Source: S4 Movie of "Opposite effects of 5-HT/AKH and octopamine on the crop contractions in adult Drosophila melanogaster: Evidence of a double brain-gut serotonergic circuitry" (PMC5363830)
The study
The authors record the activity of the crop, the sugar-storage organ of the adult fly foregut, using suction electrodes and video, and test how ingested volume, sugars and neuromodulators (serotonin, adipokinetic hormone, octopamine), applied to the crop or, for serotonin, also injected into the brain, affect its contractions.

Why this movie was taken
Most recordings were made in whole flies with the nervous system intact; this one shows a crop isolated from the fly, with the bathing fluid replaced by 1 mM serotonin (5-HT). It is colour video through a stereomicroscope, with no fluorescent marker. The red colour is presumably amaranth dye fed in sucrose solution to fill the crop. The flies are probably wild-type Canton-S males, but this is not stated for the movie. The crop's position and orientation differ between the first and last frames; whether the file includes a period before serotonin is not stated. No clock or scale bar is visible, and real timing is not given.

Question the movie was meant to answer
How does a crop separated from the rest of the fly behave when serotonin is applied directly to it?

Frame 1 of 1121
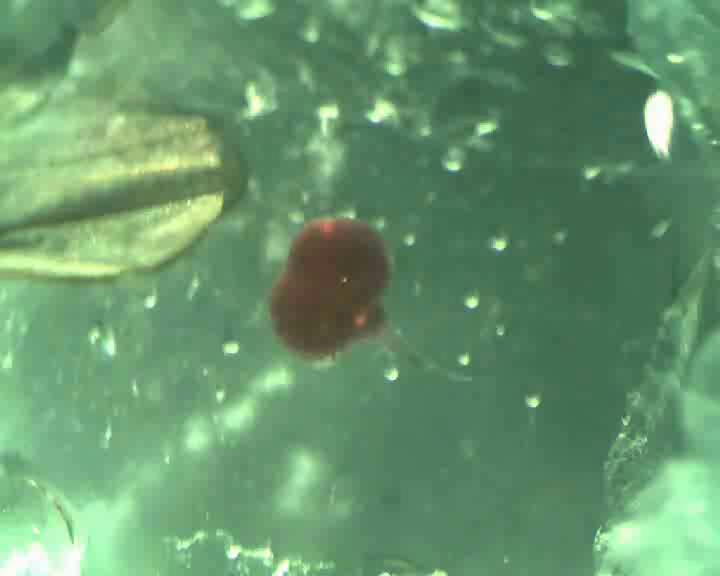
The crop is a blind, bilobed sac on the foregut, lined by a thin epithelium with cuticle on its inner face and wrapped in a loose net of visceral muscle. In the intact fly, a narrow duct carries swallowed sugar in. Contractions of the wall, coordinated with valves along the duct, later push it back toward the midgut, so the muscle sets how fast stored sugar reaches digestion. Nerves from the brain and stomatogastric system, together with circulating modulators, are known to tune this pumping.

Here the organ has been cut free, so brain commands and circulating hormones are gone, although severed nerve endings may survive in the wall. Serotonin in the bath therefore tests whether the crop's own muscle, or those remaining terminals, can respond without central control.

The crop is still well filled: two rounded lobes joined at a shallow waist hold dark contents, presumably dyed sucrose, with no obvious leak into the bath. A small bulge leads to a pale, thin strand, probably the severed duct, apparently holding little dye. The retained fluid suggests that the outlet is closed or offers high resistance. The waist could be normal lobe anatomy or local muscle tone; one frame cannot show whether the wall is contracting, or whether serotonin has arrived.

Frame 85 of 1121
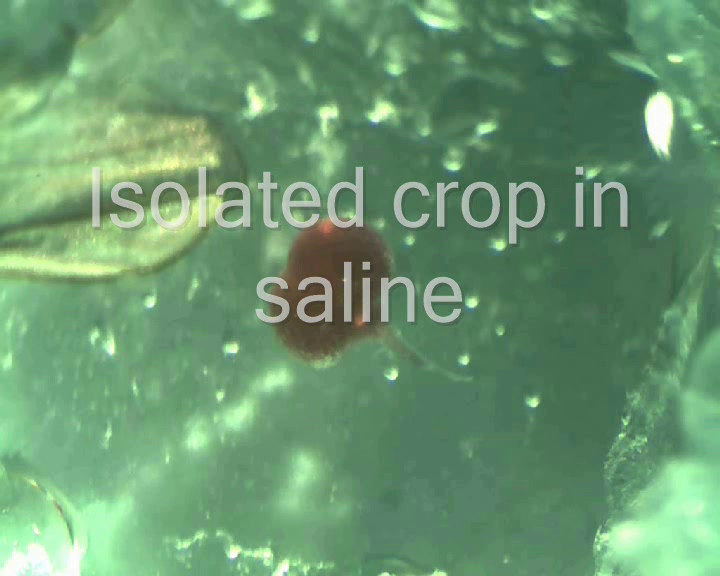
The isolated crop is quiet in plain saline. The on-screen caption identifies this as a baseline, so serotonin should not yet be in the bath.

Both lobes stay full and no wave of narrowing crosses the wall. The duct and the small bulge at its base keep their form wherever the caption leaves them visible, so nothing suggests that the outlet is opening or that muscle around it is twitching. The caption hides part of the wall, and a very small local twitch beneath it could be missed.

Without central input or circulating modulators, the muscle therefore shows no sustained rhythmic drive here. The retained dyed contents also show that stretch from filling is not, over this interval, provoking obvious emptying. This gives the quiet reference against which any response to serotonin can be judged.

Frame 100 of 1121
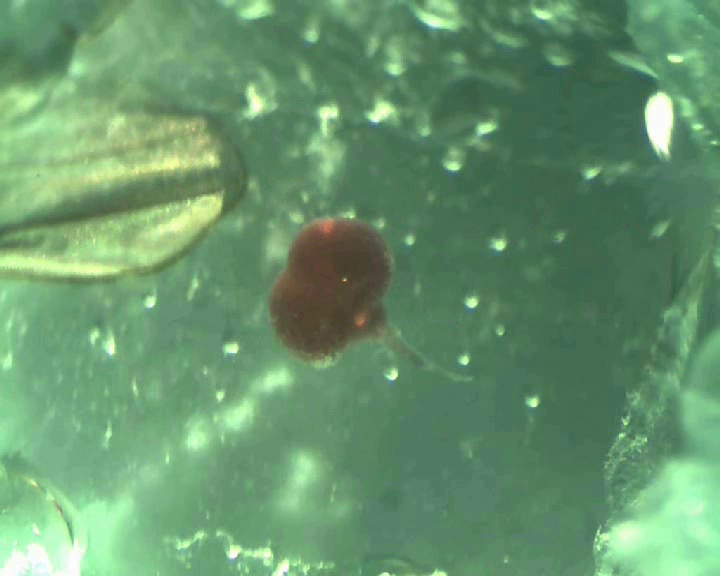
The isolated crop stays essentially at rest in saline. With the caption gone, the whole wall can be seen: both lobes keep their outline, the waist neither deepens nor travels, and the duct keeps its course. A wave of contraction would move a constriction along the sac or shift fluid from one lobe to the other, and neither appears. The waist is therefore more likely a standing feature of the bilobed organ, or steady tone, than an active squeeze.

The small bulge at the duct base is just as it was at the start, so muscle near the outlet shows no lasting change in length either.

The dyed contents remain inside, so the cut duct still holds them, probably through closure or resistance at the outlet. The muscle is quiet over this short stretch, but that does not show it is unable to contract.

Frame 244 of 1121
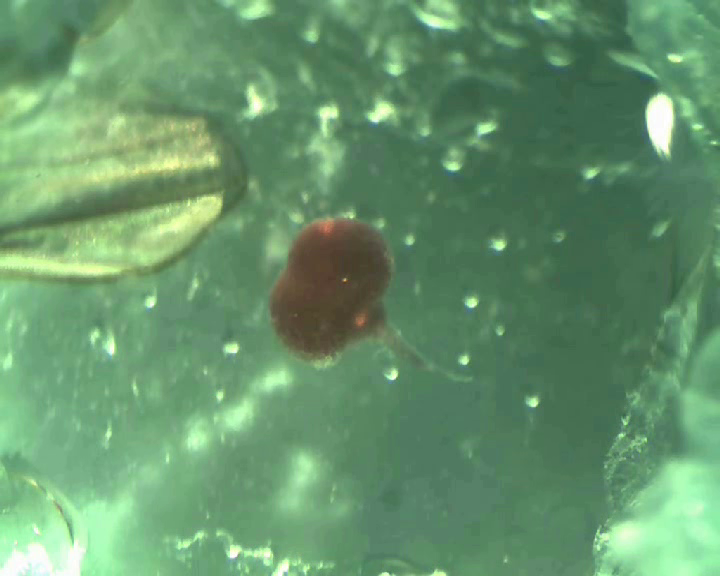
The isolated crop remains nearly quiet. Both lobes keep their size and dyed contents, no constriction travels along the sac, and the duct holds its course. The notch between the lobes looks slightly softer at the end, and the wall near the duct base varies a little. Changes this small could be weak local twitches or a shift in tone, but they are too close to image variation to count as contractions.

This longer quiet stretch strengthens the baseline: without the brain or circulating signals, the filled sac shows no obvious pumping rhythm of its own. Muscle rhythm in the gut wall can arise within the muscle itself, so the pacemaking machinery may be present but below threshold, probably for want of an excitatory modulator. Nothing visible yet marks a change of bath, and the stillness cannot distinguish healthy resting muscle from damaged muscle; a response to serotonin would.

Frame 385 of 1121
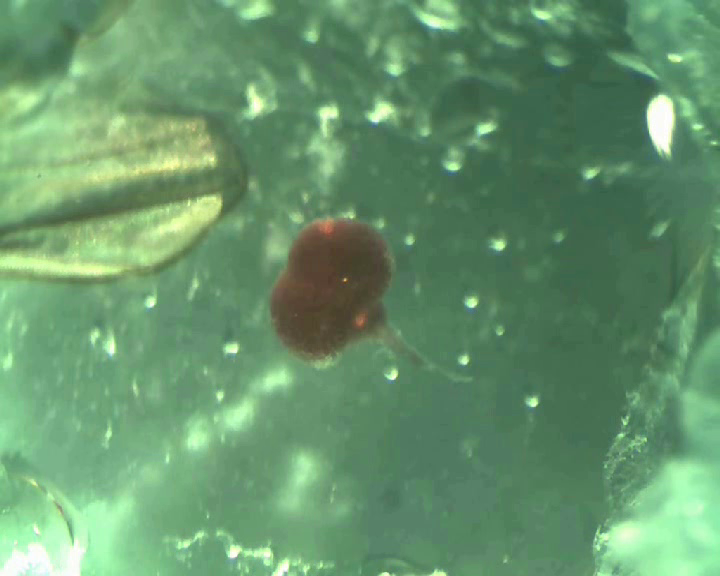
The isolated crop remains essentially at rest. Both lobes keep their size, the duct holds its course, and no narrowing travels along the wall. The waist looks slightly crisper at the end than at the start, but the change is small and inconsistent enough to be image variation. The softer notch noted earlier therefore does not develop into a steady relaxation, although a weak local shift in tone remains possible.

The retained dyed contents add something to the baseline: with no visible shrinkage of the sac, fluid is not escaping measurably through the cut duct. Passive recoil of the stretched wall is evidently too weak to overcome outlet resistance, so emptying would probably need active contraction, an opening of the outlet, or both. Nothing visible marks a bath change, so this quiet cannot be read as a failure to respond to serotonin.

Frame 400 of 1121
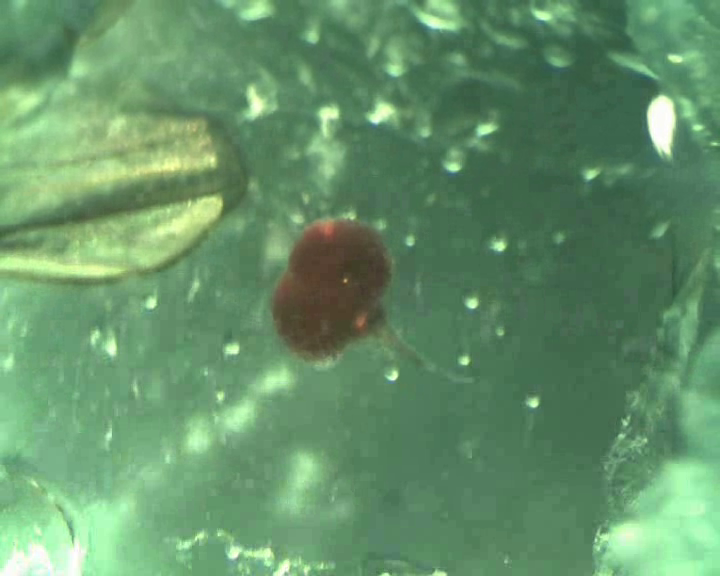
The isolated crop stays at rest over this short interval, with no travelling constriction, no visible exchange of fluid between lobes and no leak of dye from the cut duct. The one possible change comes at the very end, when the notch between the lobes looks a little deeper and the lower lobe's outer edge sits slightly further in. A brief shortening of muscle fibres at the waist could do this, but the whole picture sharpens at the same moment, so I would not count it as a contraction unless the notch goes on to deepen, relax or repeat.

The duct and its base hold their form, so nothing suggests that the outlet has opened. The muscle still shows no clear rhythm of its own without central input, and nothing visible shows that serotonin has reached it yet.

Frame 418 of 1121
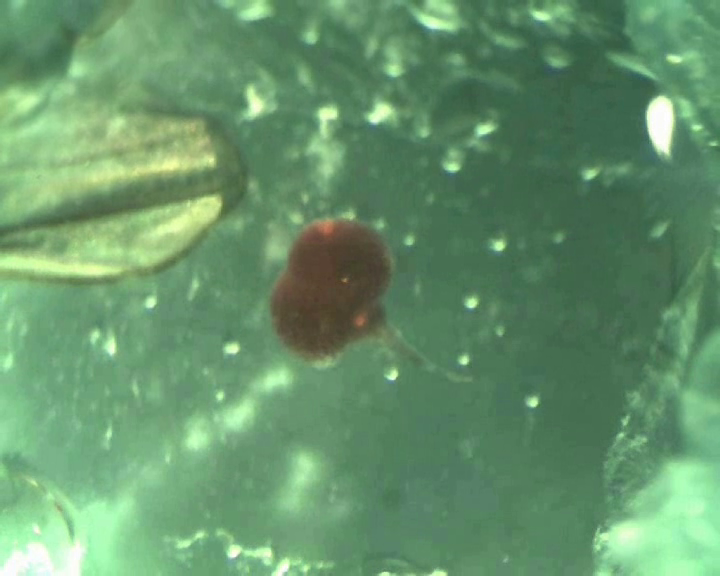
The isolated crop remains at rest, and the possible shortening at the waist does not develop into a contraction. The notch neither deepens nor cycles through relaxation and a repeat squeeze. The lower lobe's outer edge ends very slightly further out, but much of that matches a small shift of the whole scene, so the earlier inward step was probably image variation rather than muscle shortening.

Neither lobe swells at the other's expense, the duct base keeps its form, and no dye escapes through the cut end. A coordinated contraction would have to displace this nearly incompressible fluid, so the steady outlines argue against substantial pumping, though not against weak tone or twitches too small to move fluid. The muscle still shows no visible rhythm without central input, and since nothing marks serotonin's arrival, this adds to the quiet record without testing the response.

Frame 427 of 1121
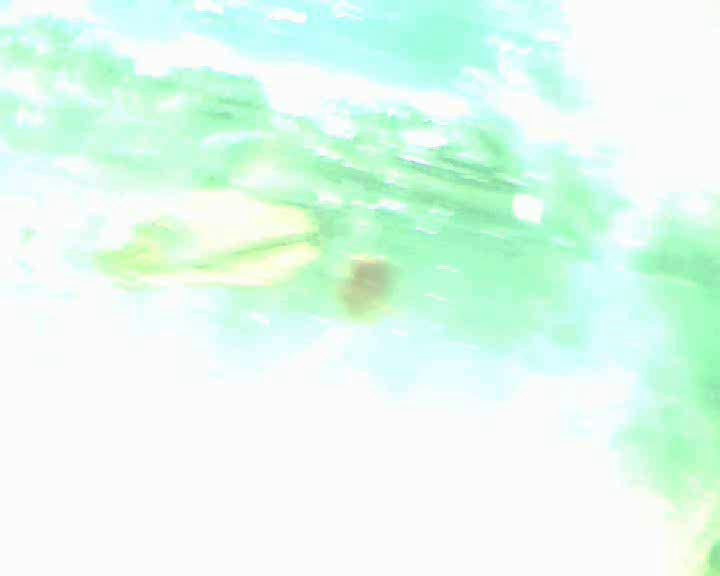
The crop's muscle cannot be read over this interval, because the whole preparation is disturbed just as the quiet record ends. Until the disturbance, both lobes stay full and the duct keeps its course. The organ then blurs, is lost from view and reappears at about half its former apparent size. Its distance from the neighbouring tissue and landmarks shrinks by about the same factor, so this is a change of scale in an overexposed view, not a contraction or emptying. The crop also keeps its place relative to those landmarks and still holds dark contents, although a small loss of fluid would not be visible.

The disturbance is probably someone handling the dish or microscope, perhaps to exchange saline for serotonin, but no pipette, flow or caption confirms that. If fluid is being exchanged, mechanical stimulation could itself provoke muscle twitches, so early movement afterwards need not be a serotonin effect. Sustained, repeated contractions would be better evidence of one.

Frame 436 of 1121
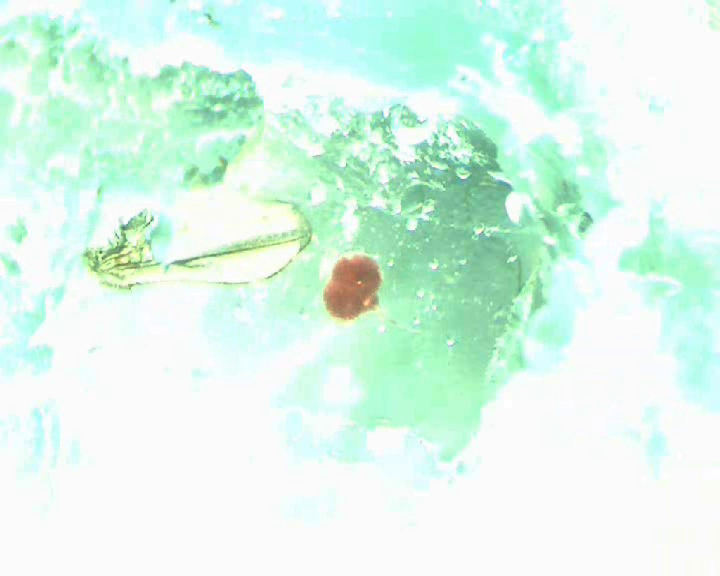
The isolated crop has come through the disturbance intact and still full. As the view clears, two rounded lobes, the shallow waist and the small bulge at the duct base are all recognisable, with a thin pale strand, probably the duct, leading away. Dark contents fill both lobes and no dye trails into the bath, so the wall has not visibly torn and the outlet still holds.

Once it is sharp, the sac keeps its outline: no constriction crosses it and neither lobe swells at the other's expense. The small displacement is shared with the surroundings, so it is not muscle shortening. The handling has therefore not set off an obvious lasting contraction, though a twitch during the blur would have been missed. The edge looks slightly scalloped, possibly from the muscle net puckering the wall, but this may only reflect the new focus and scale.

The neighbouring structure I called tissue looks like a detached wing, with veins and hinge. Nothing yet shows that serotonin is present.

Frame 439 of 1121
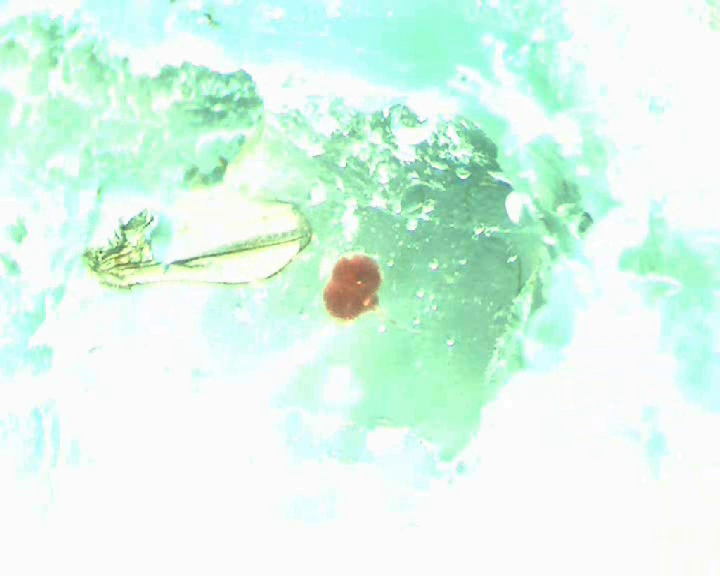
The isolated crop's muscle does not visibly shorten over these three frames. Both lobes keep their outline, the waist and the bulge at the duct base stay as they were, and the sac holds its place relative to the wing. The dyed contents remain inside, with no trail of dye along the pale strand, so the outlet still appears closed or highly resistant.

The small indentation at the far end of the upper lobe persists unchanged. That fits a standing pucker in the muscle-wrapped wall, or steady tone, better than a passing twitch. The interval is too short to rule out slow contractions, and nothing shows whether serotonin is in the bath yet, so this stillness says nothing about the response to it. It does give a sharp reference outline, at the new scale, for judging later movement.

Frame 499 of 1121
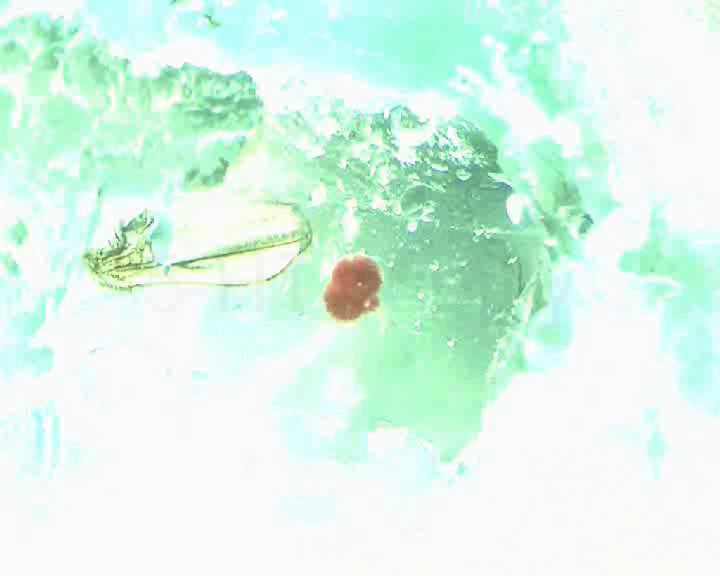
The isolated crop's muscle stays quiet even as something enters the dish area. A large out-of-focus object, possibly a pipette or a hand, passes into the edge of the field well away from the crop and is gone soon after. The sac neither shifts relative to the wing nor changes outline: the waist, the pucker on the upper lobe and the duct-base bulge all persist, and no dye escapes. Any disturbance has therefore not provoked a visible lasting contraction, though brief twitches could be missed.

The object could be delivering serotonin, but no fluid movement is visible. A very faint caption is just emerging at the end, too incomplete to read with confidence, and may mark the bath change. If serotonin has just been added, it would still have to mix through the bath and reach receptors on the muscle or surviving nerve endings, so stillness now would not mean insensitivity. The duct strand's fading at the end coincides with coarser compression, so it is not evidence of duct movement.

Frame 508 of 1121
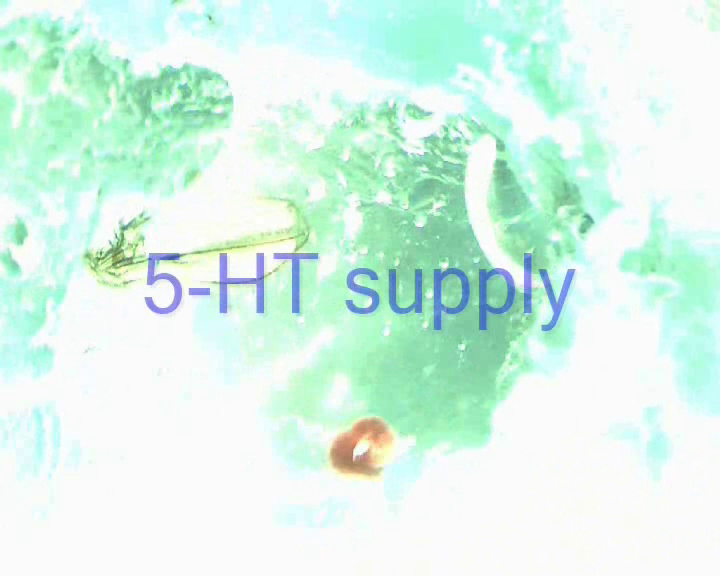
Serotonin is now being supplied to the isolated crop, as the caption states, and the incoming fluid probably sweeps the organ across the bath. The crop fades from its place beside the wing, is briefly lost, and reappears well away near the edge of the pool, turned so that the notch between its lobes faces a new way. The wing stays almost where it was, so the crop itself has moved. Visceral muscle squeezing a sac could not carry it this far so quickly, so this is passive transport, not a response to the drug.

The crop still looks full of dyed fluid and no dye trail is visible, although the paler lobe could reflect glare, the new orientation or some local thinning. The new outline cannot be compared directly with the baseline. The earlier disturbance at the scale change was therefore probably not the serotonin delivery. Any drug response should now appear as repeated wall movement once the organ settles.

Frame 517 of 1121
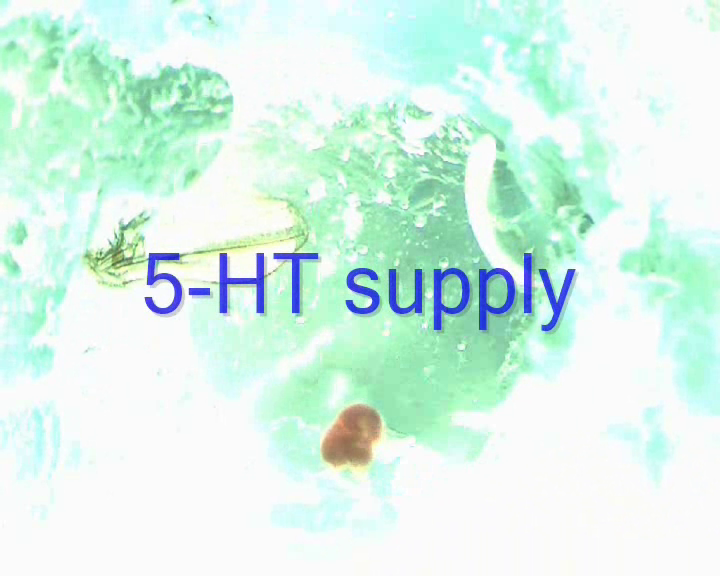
The isolated crop is still settling after the serotonin fluid was added, and its muscle response cannot yet be separated from passive turning. The bright patch over the sac vanishes and both lobes look evenly dark again. The paler lobe in the last note was therefore glare, not thinning of the wall or loss of fluid.

The sac then shifts slightly while the wing stays put, and its long axis becomes more upright, which fits residual flow or surface tension near the pool's edge. The waist looks sharper by the end and the lower lobe's far edge is indented. Muscle tightening around the wall could do this, but so could a new view of the same bilobed organ, and no squeeze relaxes or repeats.

No dye trail is visible, so the outlet probably still holds. Serotonin may be only beginning to reach receptors on the muscle or surviving nerve endings; rhythmic narrowing in a stationary sac would be the convincing sign.

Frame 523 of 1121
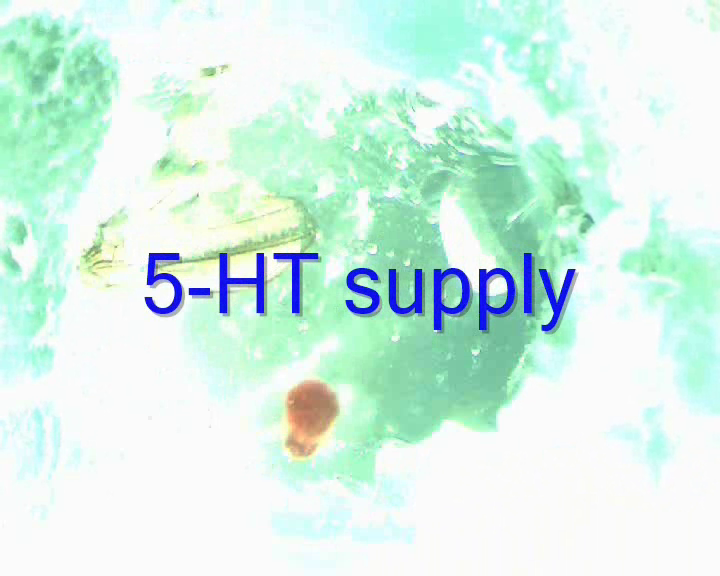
The crop's muscle may now be squeezing one lobe, but a second sweep of fluid makes this uncertain. Before that sweep the lobes are similar in size and the sac barely changes. Then the whole scene blurs, and the crop reappears shifted and pear-shaped, with one large round lobe joined by a tight neck to a small, mottled end. The wing stays nearly in place, so the crop's displacement is again passive transport.

The lopsided shape is what a contraction of one lobe would give: shortening of its muscle net would push nearly incompressible fluid across the waist and distend the other lobe. The paler, mottled small end fits a thinner fluid layer under a puckered wall. Rolling of a bilobed sac, so that one lobe is seen partly behind the other, could look much the same, and the change happened out of view. Mechanical stimulation by the flow could also trigger a squeeze without serotonin.

No dye trail is visible, so obvious emptying has not begun. Relaxation and repetition in a settled sac would decide it.

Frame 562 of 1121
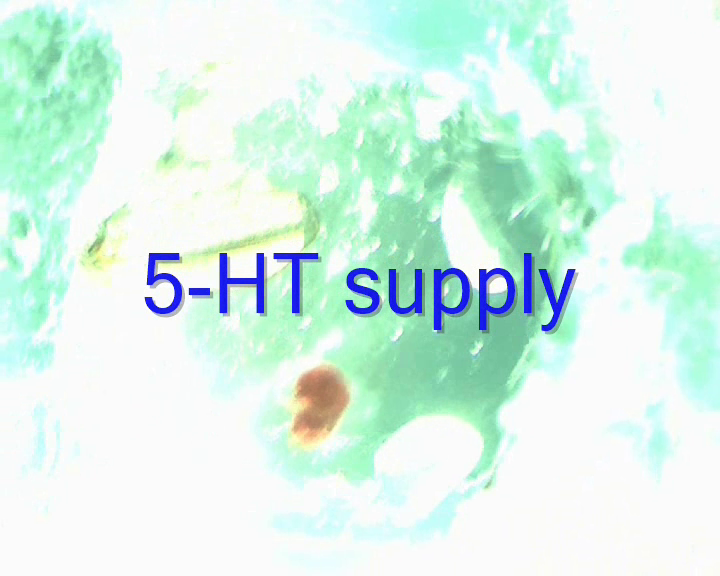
The isolated crop has settled after the second sweep of fluid but shows no clear rhythmic pumping, although its wall is no longer perfectly still. Early on, the pear-shaped sac becomes bean-shaped: the narrow end broadens into a second lobe and the tight neck becomes a notch along one side. Relaxation of a squeezed lobe could let fluid return across the waist, but the sac also shifts and turns, so rolling into a new view explains the change at least as well. That weakens the previous note's suggestion of a squeeze.

The overall outline then roughly holds, but the notch deepens, shifts and narrows by a few percent of the sac's length and the pale, mottled end changes slightly. The crop changes more than it did before serotonin at this scale, while the bath beside it does not. Slow tightening near the notch could cause this, as could further settling or rolling, and nothing repeats.

At the end the wing and bubbles smear along with the crop, so this is another disturbance of the scene rather than muscle movement. No dye trail is visible. Serotonin may still be mixing or reaching its receptors.

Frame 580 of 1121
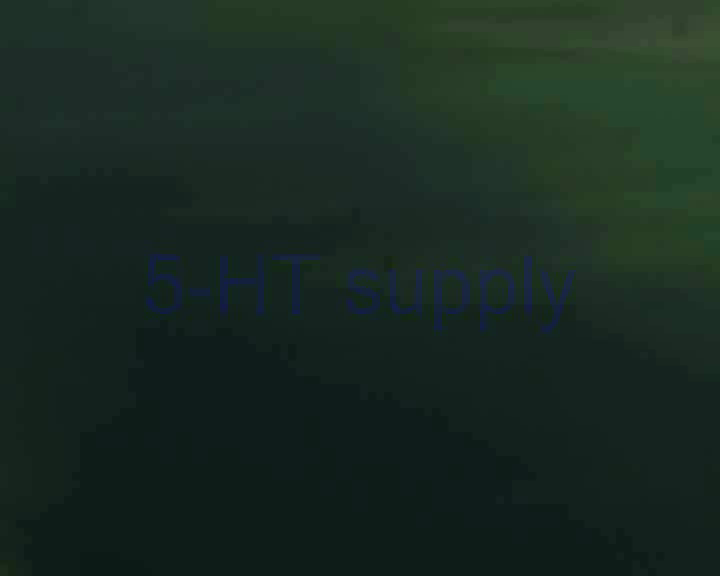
The isolated crop shows no visible pumping in the brief clear view after the disturbance. The wing, bubbles and crop move together and keep their spacing, so the dish or microscope was shifted; the muscle did not move the organ.

Once the scene steadies, the sac has one large rounded lobe and a narrower, mottled end with a scalloped edge. Muscle fibres tightening around that end could pucker the wall and press fluid into the larger lobe, as serotonin-driven contraction might. The shape holds without relaxing or repeating, however, so steady tone, a slightly turned sac or the sharper focus are equally possible, and the caption overlaps the small end. No dye visibly trails into the bath.

The whole scene then smears and goes dark, probably from further handling or a change of magnification, so the crop's behaviour is unknown at the end. Serotonin has been supplied, but this still view is too short to judge the muscle's response.

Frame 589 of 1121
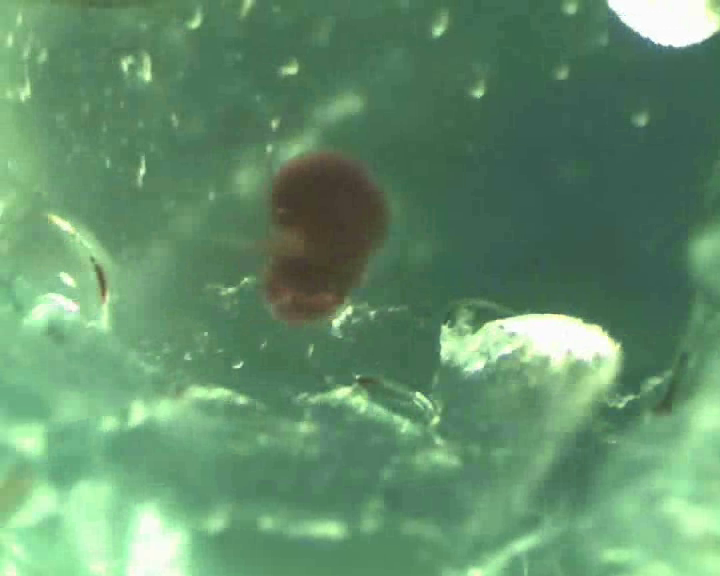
The isolated crop has survived the handling and still holds its dyed fluid, with the first faint hint that its wall may be tightening in serotonin. The view clears at about twice the magnification, and the same bubbles and pool edge lie around the sac, so its outline can be matched to the earlier one. One large lobe and a smaller, mottled one are still joined at a one-sided notch, from which a pale haze, possibly the duct base, extends. The lopsided shape has therefore outlasted the disturbance, as steady tone or a settled resting position would allow.

The shape at first holds, then the whole scene shifts together, which is not muscle movement. Afterwards the notch cuts in more sharply and the smaller lobe looks rounder and more distinct. Shortening of muscle fibres around the waist would do this, probably through serotonin receptors on muscle or surviving nerve endings. However, the focus sharpens at the same moment and the squeeze has not relaxed or repeated, so this remains a possibility.

No dye visibly leaks, so any tension is not yet enough to overcome the outlet.

